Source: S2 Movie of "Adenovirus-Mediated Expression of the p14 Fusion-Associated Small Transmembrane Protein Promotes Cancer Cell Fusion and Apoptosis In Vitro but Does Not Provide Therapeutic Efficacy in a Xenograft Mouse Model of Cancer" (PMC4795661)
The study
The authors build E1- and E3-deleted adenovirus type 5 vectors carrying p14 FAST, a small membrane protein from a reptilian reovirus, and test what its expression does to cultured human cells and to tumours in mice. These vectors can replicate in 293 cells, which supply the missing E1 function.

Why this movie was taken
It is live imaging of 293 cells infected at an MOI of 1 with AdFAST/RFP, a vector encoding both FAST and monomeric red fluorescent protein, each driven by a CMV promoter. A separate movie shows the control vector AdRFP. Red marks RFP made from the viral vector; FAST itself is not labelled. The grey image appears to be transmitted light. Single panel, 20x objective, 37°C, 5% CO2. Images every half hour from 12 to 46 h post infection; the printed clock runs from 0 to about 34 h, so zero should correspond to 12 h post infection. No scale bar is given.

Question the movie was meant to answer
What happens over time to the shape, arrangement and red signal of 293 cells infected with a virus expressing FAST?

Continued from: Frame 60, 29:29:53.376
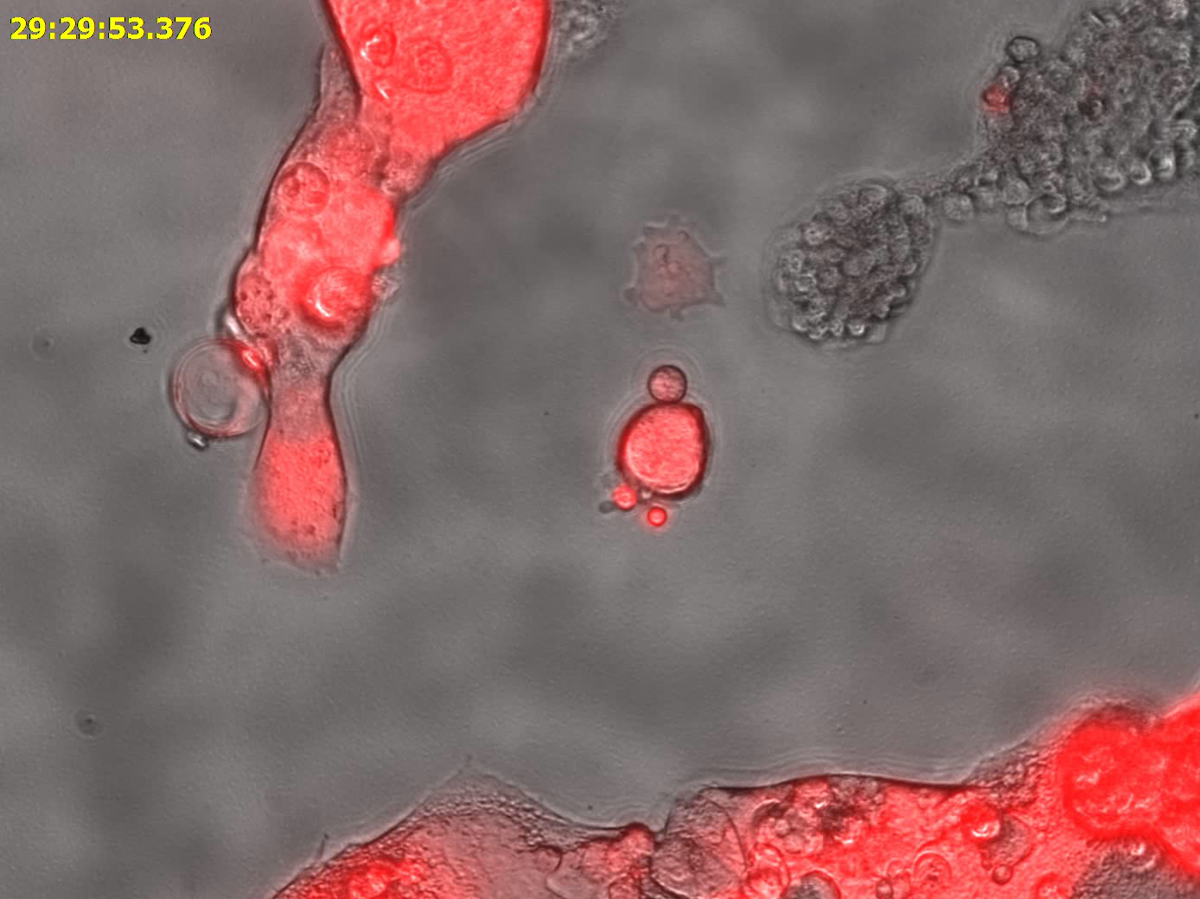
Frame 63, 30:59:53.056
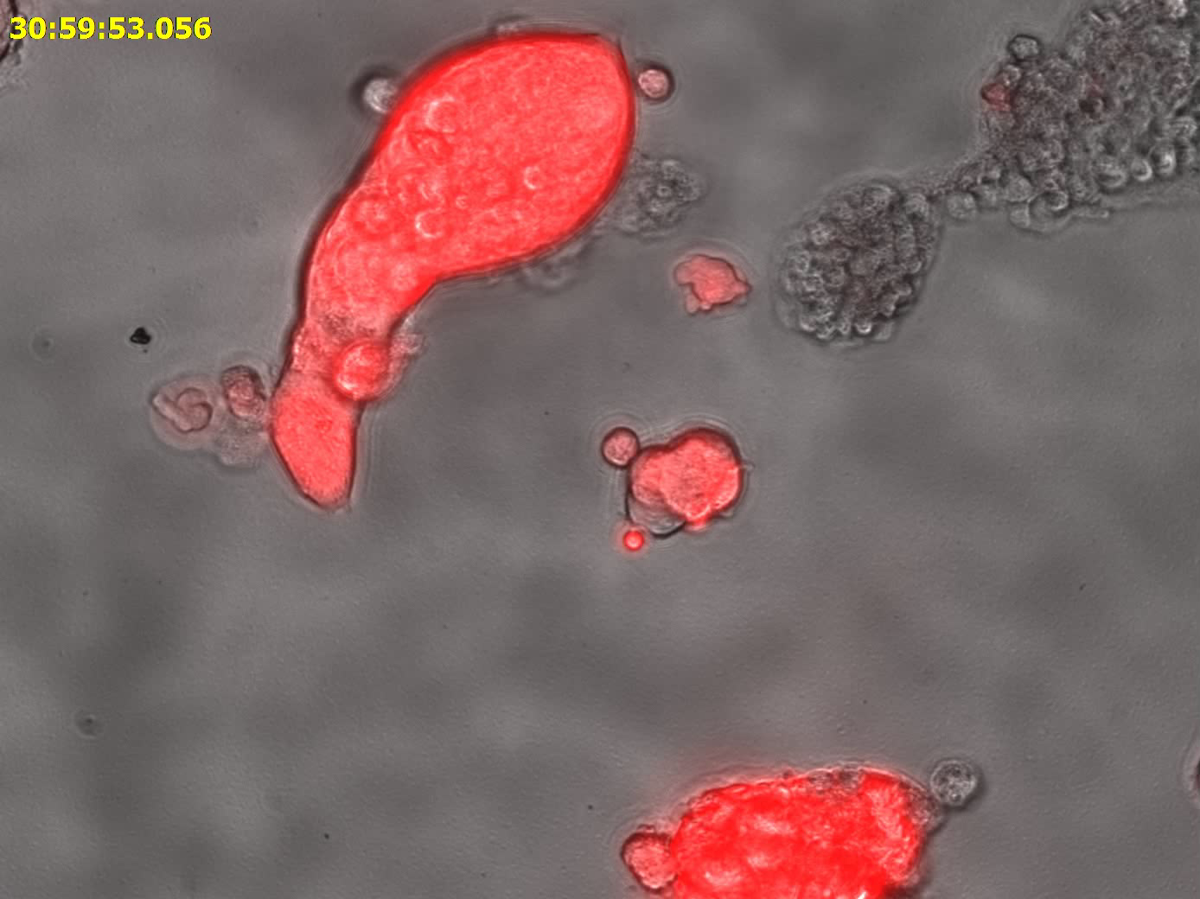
The last spread part of this 293 field contracts into dense bodies. The lower layer retreats through 30.5 h, then within half an hour becomes a compact, intensely RFP-rich mass, parted from its neighbours and rounded off from the torn edge. The upper island releases its frayed tail and draws its far end into view, ending as one smooth, elongated body by 31 h. Its sharp internal RFP step softens by 30 h and is nearly gone by 31 h, so its two parts probably fused and mixed, although thickening, and RFP close to the display ceiling, could hide a remaining step. A pale, granular neck still separates the tail.

A bright, rounded expresser stays distinct on that neck. It cannot be traced with confidence to the earlier bright sphere, which had become a bulge on the island's other side, so it shows only that one rounded cell remains unmixed. The clear bubble has collapsed by 30 h into crumpled membrane, as a ruptured fluid compartment would. Even the ragged, faint remnant detaches and balls up, so it remained contractile. The central body becomes lobed beside a clear, RFP-poor pocket, possibly a new sealed bleb. The granular masses do not change, fitting dead material.

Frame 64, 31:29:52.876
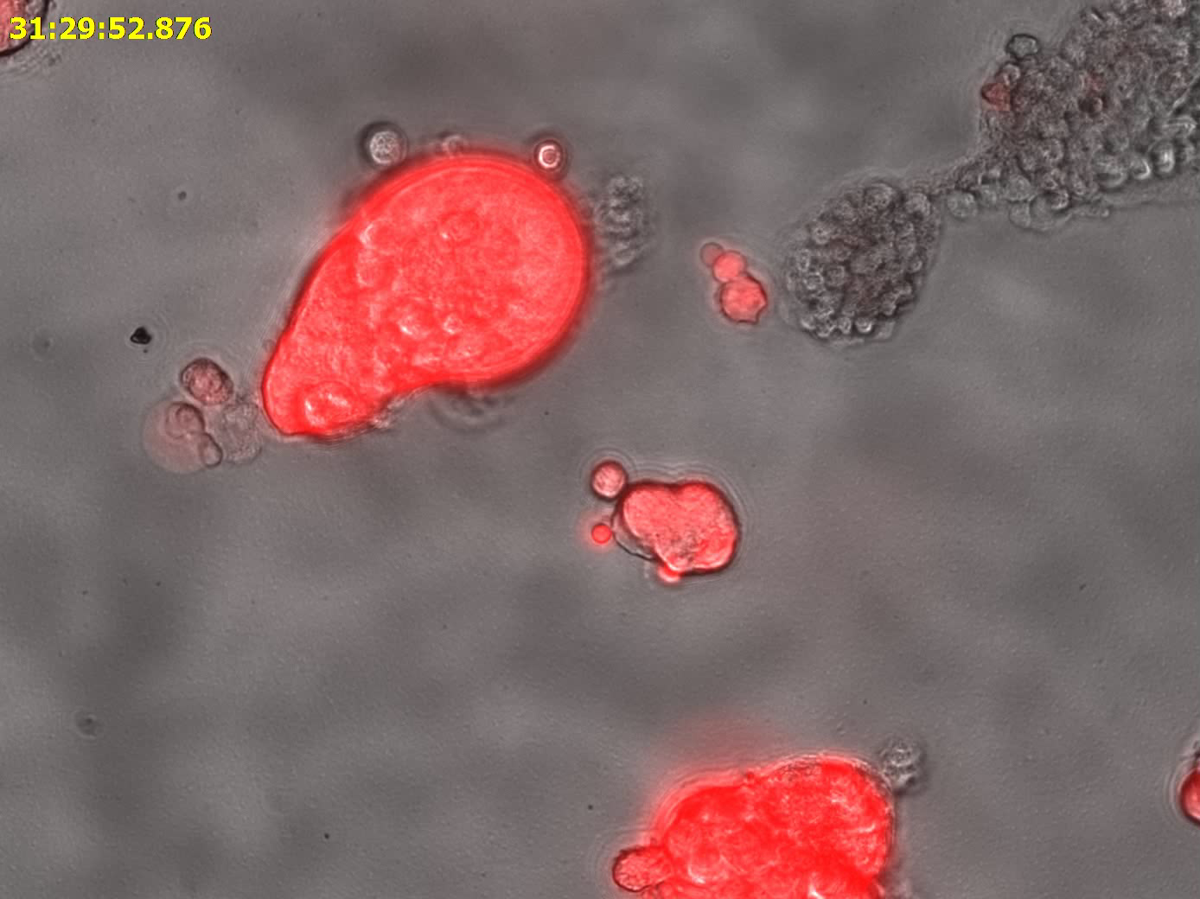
The upper syncytium pulls itself in along its long axis, as a contractile body should once little adhesion is left to keep it stretched. Both ends move inward within half an hour, its length falling by nearly a third, and the elongated form becomes a broad teardrop. The pale, granular neck disappears and RFP now reaches the tapered tip, so the tail probably belonged to the same contractile unit; it may have been connected through the thin neck already, or fused now. Folding, thickening and RFP at the display ceiling could hide a remaining boundary. An oval outline at the tip may be the rounded expresser from the neck, but whether it has fused or merely overlaps is unclear. Retained RFP argues against major membrane rupture.

The balled-up remnant becomes a short chain of rounded, RFP-positive lobes, probably by blebbing. The central body smooths while its RFP-poor pocket shrinks to a rim, more like a bleb retracting or losing fluid than one filling with cytoplasm. The lower mass compacts only slightly, and the granular masses stay inert.

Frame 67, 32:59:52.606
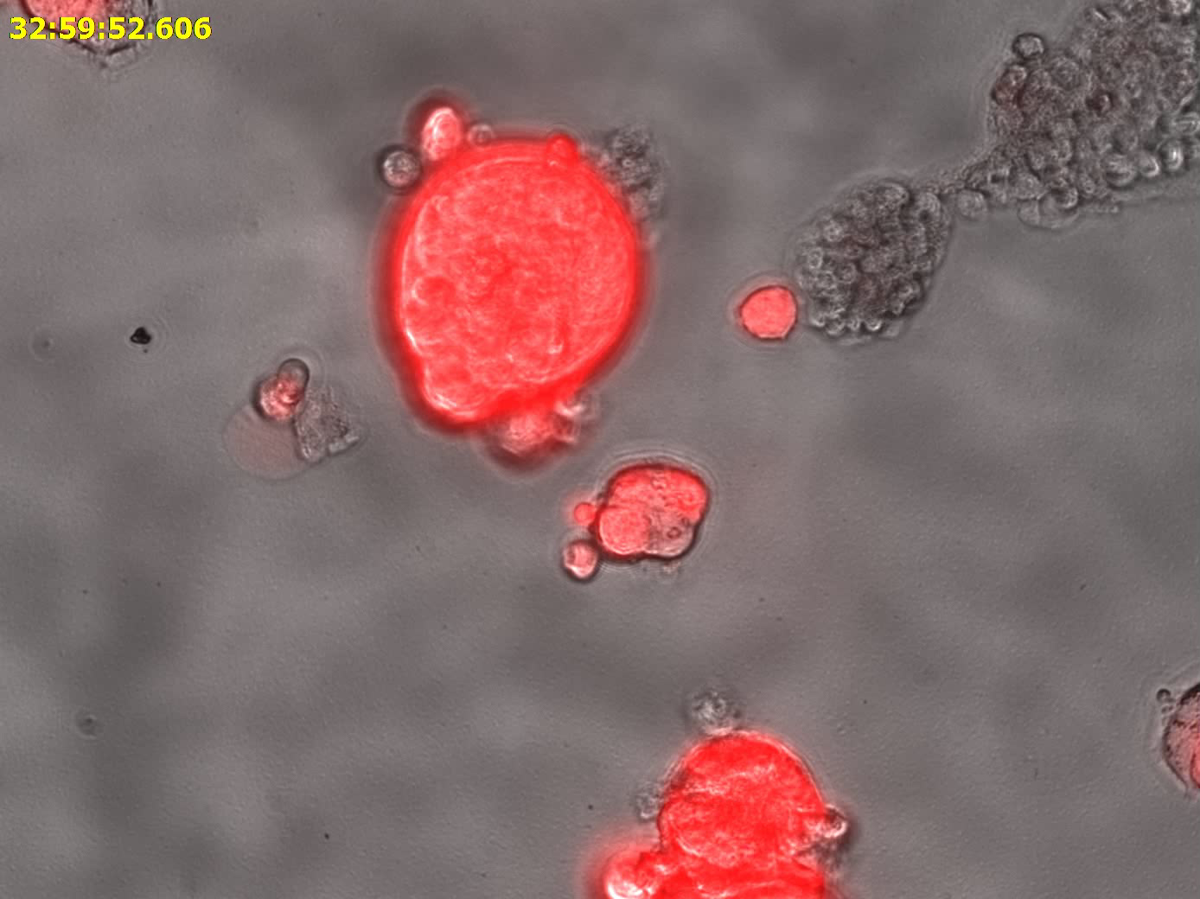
The upper syncytium now behaves like a single tensed droplet. Over three half-hour steps its tapered end is drawn in, and its length-to-width ratio falls from about 1.6 to 1.2 by 33 h with almost no change in footprint, as expected when cortical tension acts on shared cytoplasm with little adhesion left to oppose it. RFP stays bright, so its membrane has probably not ruptured widely; it is too near the display ceiling to prove complete mixing. RFP-positive knobs enlarge on its upper and lower margins; these could be blebs forced out by internal pressure, or attached cells shifting into view.

The remnant's side lobes thin by 32 h and are gone by 32.5 h, leaving one sphere. Lobe retraction fits reversible blebbing, although shedding is possible. It lies close to the inert granular mass without visible RFP transfer.

The central body's clear rim disappears, but RFP-rich lobes border a granular, RFP-poor one. That step suggests its cytoplasm is not fully mixed, or includes an RFP-excluding compartment. The lower mass rounds into a dome, with a crease still separating it from material below.

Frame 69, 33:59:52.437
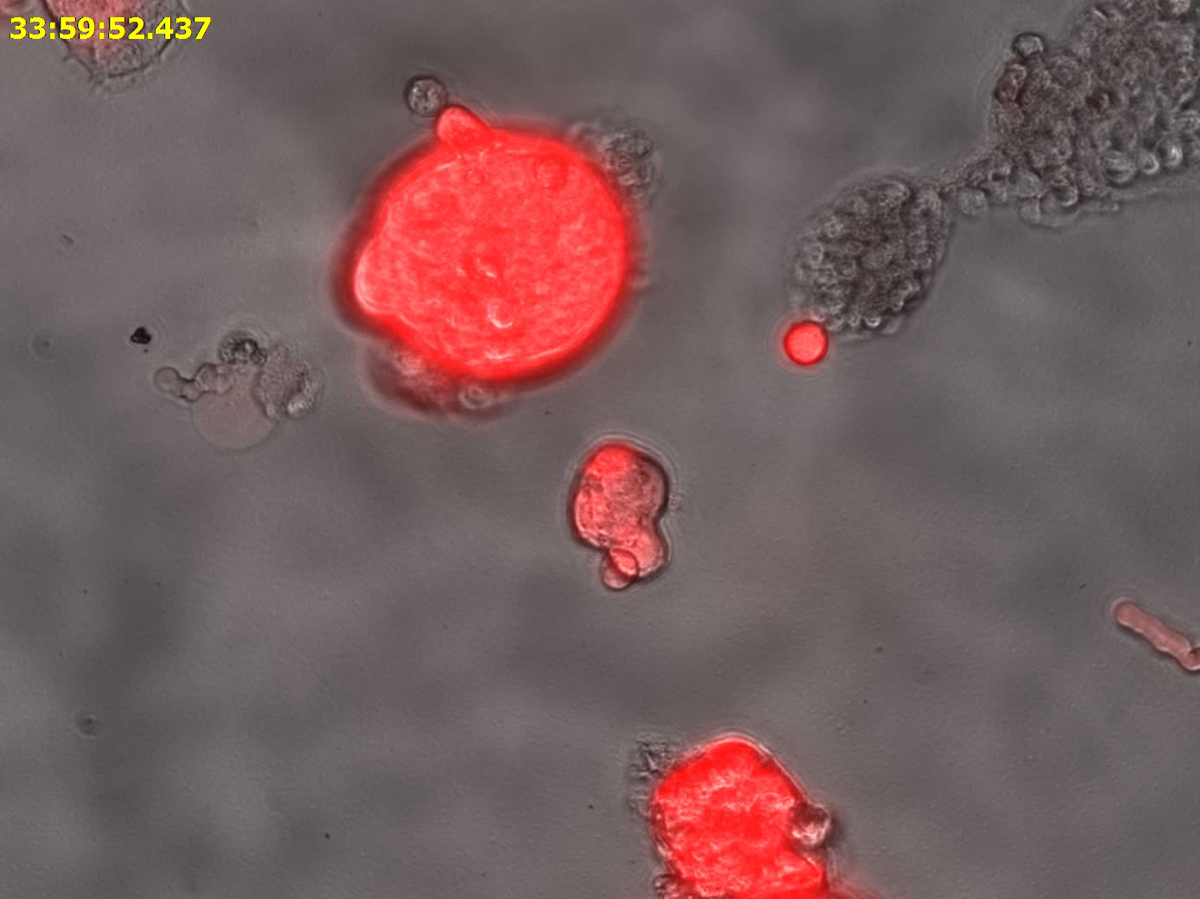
By 46 h post infection, the 293 sheet has become detached, mostly RFP-rich bodies, some now dying. The upper syncytium finishes rounding by 33.5 h and then holds its shape; its knobs and basal bulge shift clockwise around it, mostly by 33.5 h, so it is probably rolling while loosely anchored. Its RFP stays intense, consistent with shared cytoplasm inside a largely intact membrane.

Smaller bodies fare differently. Beside the crumpled bubble, a small RFP-positive cell loses most of its RFP by 33.5 h while an outline remains, and only pale vesicles lie there by 34 h. Lysis would release cytosolic RFP this way. The remnant sphere instead shrinks and brightens slightly in the last half hour, which fits condensation, though slow leakage is not excluded. The central body's RFP looks uneven as it turns and changes shape, but its mean brightness hardly changes, so leakage need not be invoked.

The granular masses stay inert. Fusion, tension, detachment and death follow a plausible FAST sequence. In the AdRFP control at this time many single, rounded RFP-positive cells sit on a sheet that is still widely attached, although it has gaps, so rounding and death alone can be viral, but the giant detached bodies depend on FAST in this comparison.

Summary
Each infected 293 cell makes RFP and, by design, unlabelled FAST from the vector; E1 in these cells also permits vector replication. FAST goes to the plasma membrane and need be present in only one of two fusing cells [PMC2646142]. At clock 0 (about 12 h post infection) the sheet was nearly continuous and RFP-dark. RFP appeared from about 1 h, in scattered cells at different times. At 10–10.5 h, concentrated RFP spread from one cell into a wide, dim area while the local total stayed constant within 1%, the best single sign of fusion. Probable further fusions followed at upper right in the same step and at lower left by 13 h, and by 18 h one connected RFP haze covered about 60% of the field, while some bright cells rounded or condensed.

From about 18.5 h the layer behaved as if under tension. One expanse had collapsed into RFP-poor granular masses by 21 h; tears then widened, and the remaining sheet broke into islands between 25 and 29.5 h. These recoiled into dense, RFP-rich bodies by 31 h, and the upper one was nearly round by 33.5 h. Some small bodies lysed or condensed by 34 h.

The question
The cells change from a flat, RFP-dark sheet (0 h) to scattered RFP-positive cells in a still-attached layer (10 h), a merged-looking, tearing sheet (22 h), retracting islands (29.5 h) and isolated, rounded bodies (34 h). RFP goes from undetectable to patchy, then diffuse, then intense as material contracts, although the granular masses stay RFP-poor.

The movie answers the descriptive question clearly. With AdRFP at matching times, many separate RFP-positive cells round up and some become lobed, but much of the sheet is still attached at 34 h and no giant RFP-filled body forms. Rounding and some death can thus follow infection alone, whereas wholesale collapse into a few large bodies goes with FAST; this rests on one field of each. Membranes and nuclei are unlabelled, so fusion is inferred mainly from RFP redistribution. The even RFP of the late bodies is weak evidence of mixing, because it is near the display ceiling.

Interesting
1. Collapse looks mechanical: edges recoil when bridges break, and freed bodies round up. Rounded gaps also open in the AdRFP sheet from about 25 h, so tension and detachment are not unique to FAST; sharing cytoplasm may let a whole patch fail together. I am fairly confident of tension, less so of its source. Blebbistatin, laser cuts and traction force microscopy in both infections would test it.

2. Contracted material has two fates: granular masses that are RFP-poor and barely change after 22 h, and smooth bodies that retain RFP and keep changing shape. The central mass lost about half its RFP while condensing and more than half of the rest between 21 and 22 h at unchanged density, so membrane leakage is likely there; the upper-right layer had dimmed hours before it contracted, through leakage or dilution. In A549 cells the same kind of vector causes fusion, apoptosis and loss of membrane integrity [PMC5095592]. A membrane-impermeant dye with caspase and ATP reporters would show the order.

3. Some bright expressers stay separate despite contact, such as the sphere beside the central mass at 22 h. Rounding, poor adhesion or too little surface FAST may block fusion, or a pore may open without expanding, since pore expansion is a slower, separate step in other systems [PMC2646142]. Separation is likely, the cause a guess. Tagged FAST, a membrane marker and mixed cells carrying different cytosolic dyes could test this.

